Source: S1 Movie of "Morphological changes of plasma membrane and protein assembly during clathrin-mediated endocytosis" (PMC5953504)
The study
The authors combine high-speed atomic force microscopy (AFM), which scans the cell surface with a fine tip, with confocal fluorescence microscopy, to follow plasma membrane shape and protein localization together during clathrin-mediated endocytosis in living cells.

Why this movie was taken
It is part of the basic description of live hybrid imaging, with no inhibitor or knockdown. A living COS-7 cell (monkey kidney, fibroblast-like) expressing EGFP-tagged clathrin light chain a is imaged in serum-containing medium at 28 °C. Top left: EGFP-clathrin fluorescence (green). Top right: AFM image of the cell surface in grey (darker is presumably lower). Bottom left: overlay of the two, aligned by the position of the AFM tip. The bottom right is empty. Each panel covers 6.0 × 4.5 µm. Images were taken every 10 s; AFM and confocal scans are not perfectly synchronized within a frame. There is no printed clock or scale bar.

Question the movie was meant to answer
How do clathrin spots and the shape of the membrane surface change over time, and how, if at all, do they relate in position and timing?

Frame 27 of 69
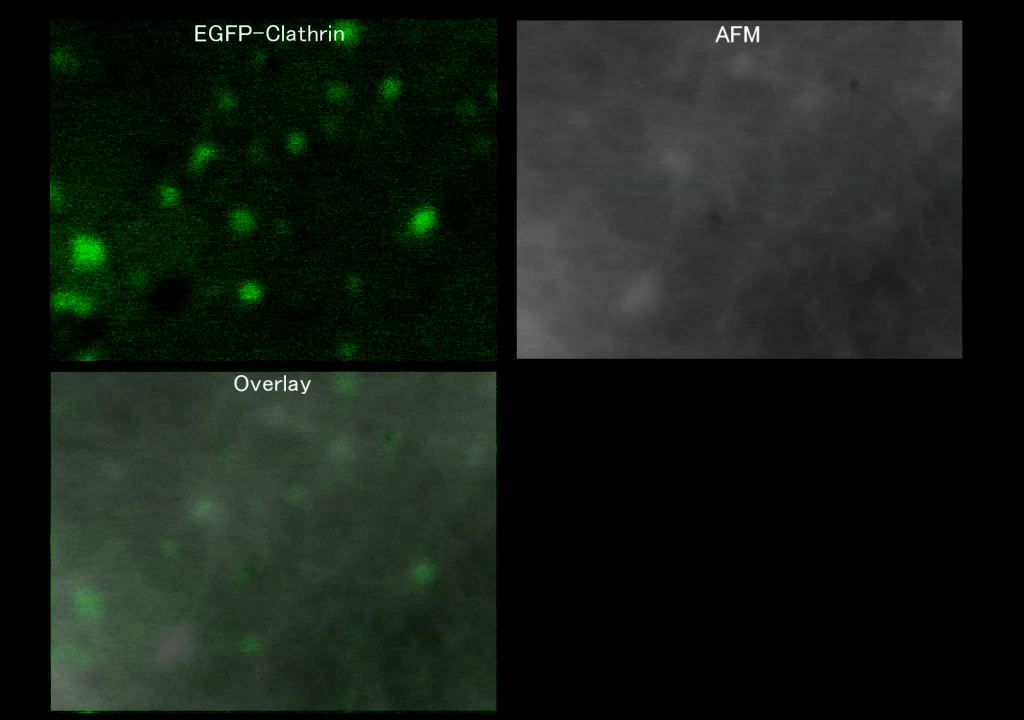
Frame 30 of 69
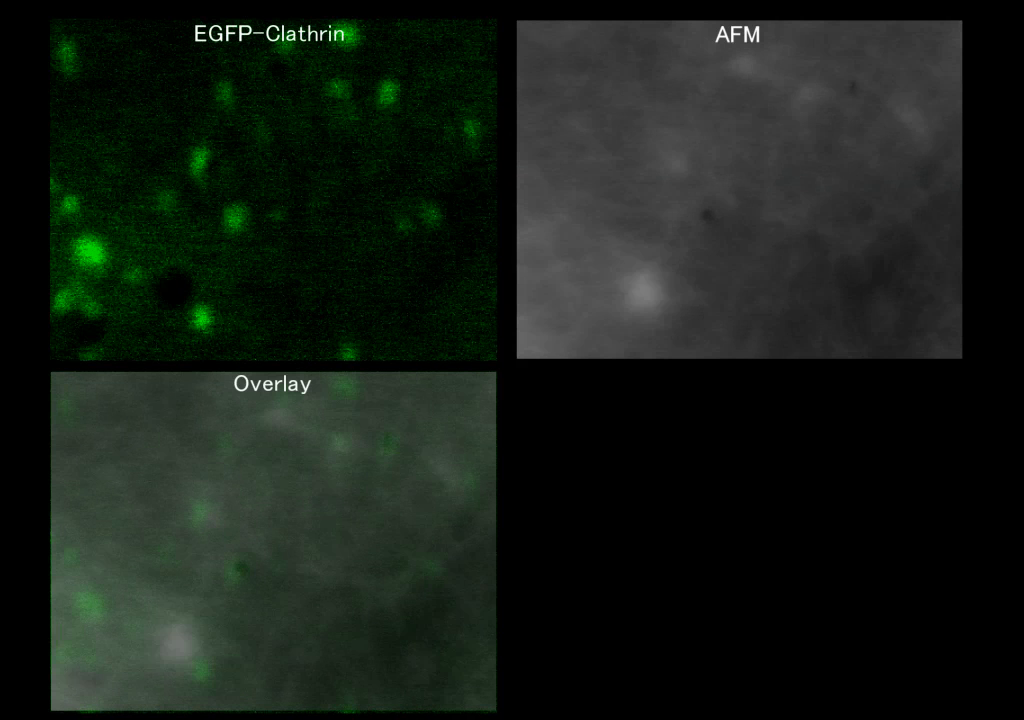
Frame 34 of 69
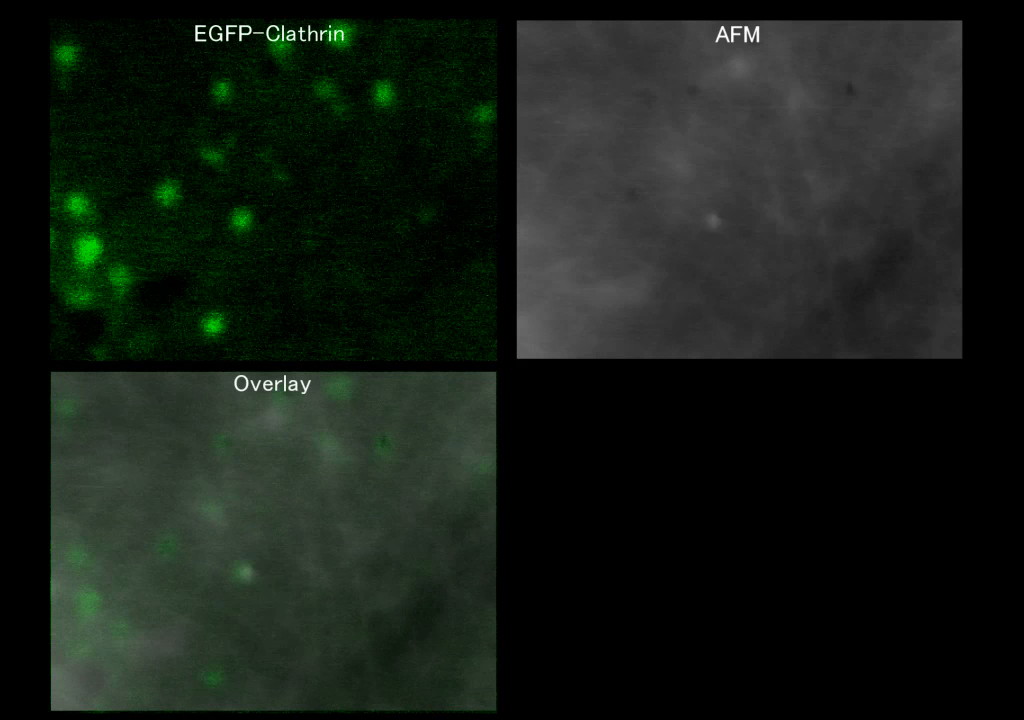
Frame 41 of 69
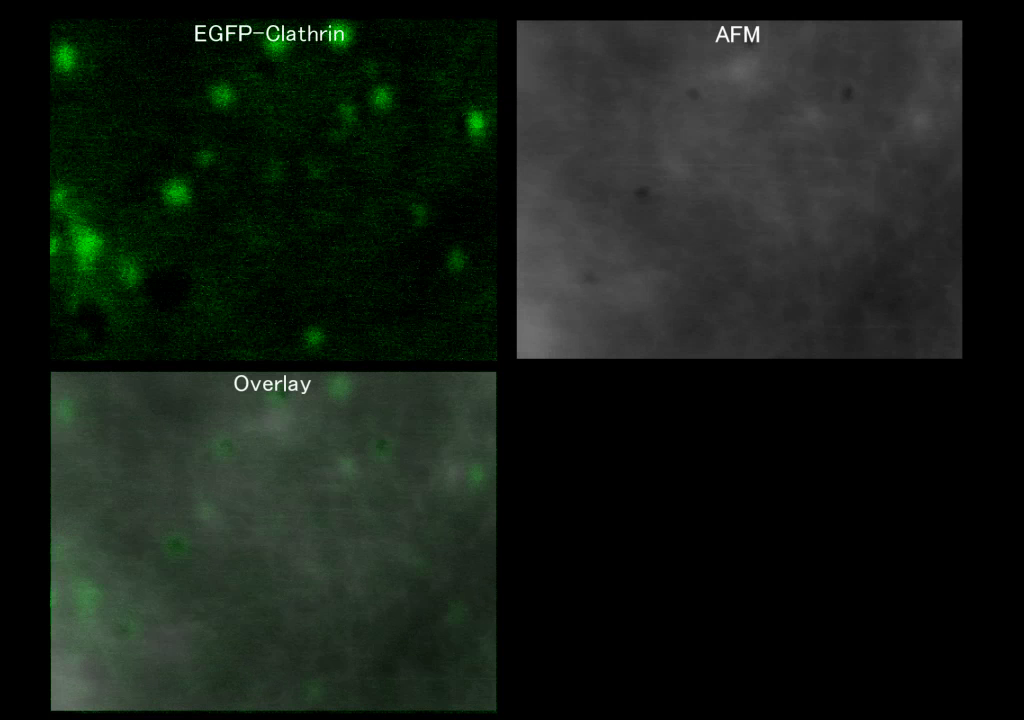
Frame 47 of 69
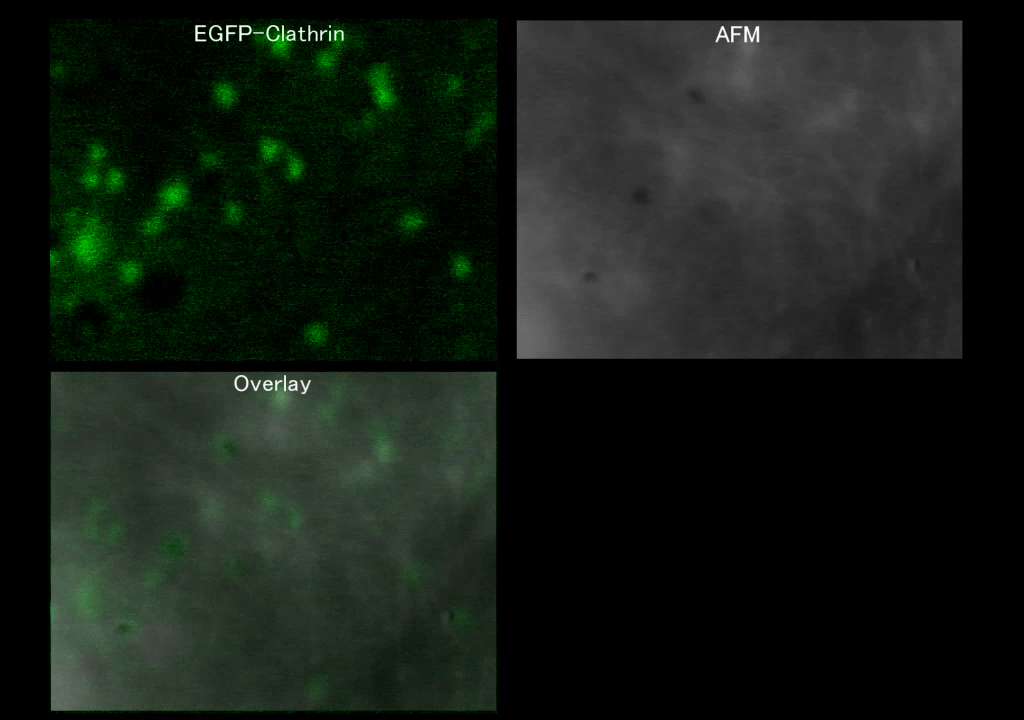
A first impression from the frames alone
One membrane site builds, opens, caps and clears a coat, then repeats the cycle with a much smaller cap. Seen: a coat builds here, opens, caps at frames 34-35 and is gone by about frame 37-41. A faint spot is back at nearly the same place by frame 45, opens by about frame 52 and caps again around frames 56-57. The two coats lie within about 0.1 µm of each other, with a clathrin-poor gap of roughly 80 s. Inference: leftover adaptors, PIP2, cargo or a local gap in cortical actin could mark a reusable spot. The first cap is bright and sharp and the second is tiny, so cap size is not fixed by location. One pair chosen after the fact is weak evidence, with a chance of about 4% under random placement by the estimate in the notes.

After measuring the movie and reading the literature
A coated pit returns near a sealed site
At one place on the top of one living cell, a clathrin pit grew, was sealed by a large membrane bump and vanished, and about 80 seconds later a second pit began some 0.1-0.2 micrometres away and closed with a smaller bump; whether the place was reused or the second pit fell there by chance is not settled.

What is not shown comes first: nothing in this movie tests why a second pit formed here. Adaptors, lipids, cargo and actin are not imaged, and the position tests are mixed.

What is seen is solid, and is 1 of 9 pit closures followed in one cell. A coated pit forms when clathrin gathers on the membrane and bends it inwards; many are sealed by a passing membrane bump, the cap. Near the middle of the field clathrin appears at frames 19-20, a pit is open from 22, and a bright cap covers it at 34-36. Clathrin peaks at 35 and is at background at 42-43. A new coat is present at 44-45, a pit from about 47, a weaker cap at 56-57, and all is gone by 60. The second cap has about 0.4 times the display height and a seventh of the area. The coats lie 111 nm apart after drift correction; the AFM pits are 147-180 nm apart at handover and about 90 nm at their final positions. Drift does not create the pairing.

Full clathrin loss and gradual rebuilding make two successive pits the likely reading. Whether the place was reused is open. In S1, 5 of 27 lost coats were followed nearby within 150 s, against 1.9 with swapped positions (p=0.018), but this includes the pair that prompted the test and four that are not clear double cycles. S2 and S3 give 10 of 204 against 7.5 at 150 nm (p=0.20), and only a marginal excess at 250 nm (p=0.049). AFM pits in S1 give p=0.10-0.16 against uniform placement. One loose repeat exists in S3, and none was confirmed in S2 or S9.

The paper already reports re-opening, compares it to hot spots and favours re-formation. Its cases stay closed 10-70 s, keep 14-70% of their clathrin and seldom follow a cap. Here the pit is closed for about 130-140 s, clathrin reaches background, and the first closure is capped. The other figures opened (Figs 2, 3, S3, S5, S7) do not show this pair, though one capped pit in Fig 2C has a weak late clathrin rise. Serial pits at hot spots are established, mainly on the adherent surface.

What remains new is narrow: on the free surface, a capped and emptied place may host a second capped pit. Longer recordings with AP2 and FCHo, scored blind, are needed.

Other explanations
1) Chance neighbour, in an area with uneven pit density: about 45%; not excluded (AFM uniform p=0.10-0.16; S2+S3 at 150 nm p=0.20).
2) The same pit re-widening, or its vesicle re-fusing: about 5%; against it, clathrin is at background at 42-43 and rebuilds gradually, the first closure is capped, and the gap exceeds the paper's 10-70 s. Scission itself was not measured.
3) Drift: small, and correction lowers the separation from 134 to 111 nm. Lateral membrane flow relative to the cortex is untested.
4) A lingering or basal spot: true for frames 38-39; not for cycle 2, which has its own AFM pit and cap.
5) AFM tip effects: unlikely as sole cause of caps that follow pits and coincide with the clathrin peak, but the relative cap size may partly reflect 10 s sampling; 'much smaller' is one comparison.

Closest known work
Nearest: PMC5953504 (source, opened): re-opening compared to hot spots. Same: second pit and coat at nearly the same place on the free surface. Differs: shorter closed time, residual clathrin, and capped pits seldom re-open.
PMC2731173 (opened, keyword passages): canonical pits forming consecutively at one location, found primarily on the adherent surface, as earlier in COS cells; AP-2 hot spots not detected on the free surface of astrocytes. No topography.
PMC3062526 (opened, keyword passages): scissions cluster at hot spots; one clathrin structure can host several, and about half leave the coat behind. No topography.
PMC10393992 (opened, keyword search only, no match): HS-AFM of CIP4 and asymmetric pit closing.
Left as new: one free-surface pair in which a capped closure with full loss of visible clathrin is followed by a second capped pit.

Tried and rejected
Five-movie pooled test (29 against 18.9, p=0.014) rejected: S4 has 87% duplicate frames and S9 clathrin is noisy. A check counted static labels and was discarded. The permutation in a check (S1: 5 against 4.4, p=0.47) could count a pit's own birth; a check removes that (5 against 1.93, p=0.018). Both are reported. The AFM pit detector in S2 gave 205 tracks, mostly cortex texture, so its pooled result is unused; in S3, AFM pits within 250 nm were 18 against 13.4 swapped (p=0.08) and within 150 nm 8 against 7.9 (p=0.54). The reader's 4% chance figure was not reproduced (0.10-0.16 for AFM pits). Matching to Fig 2C failed.

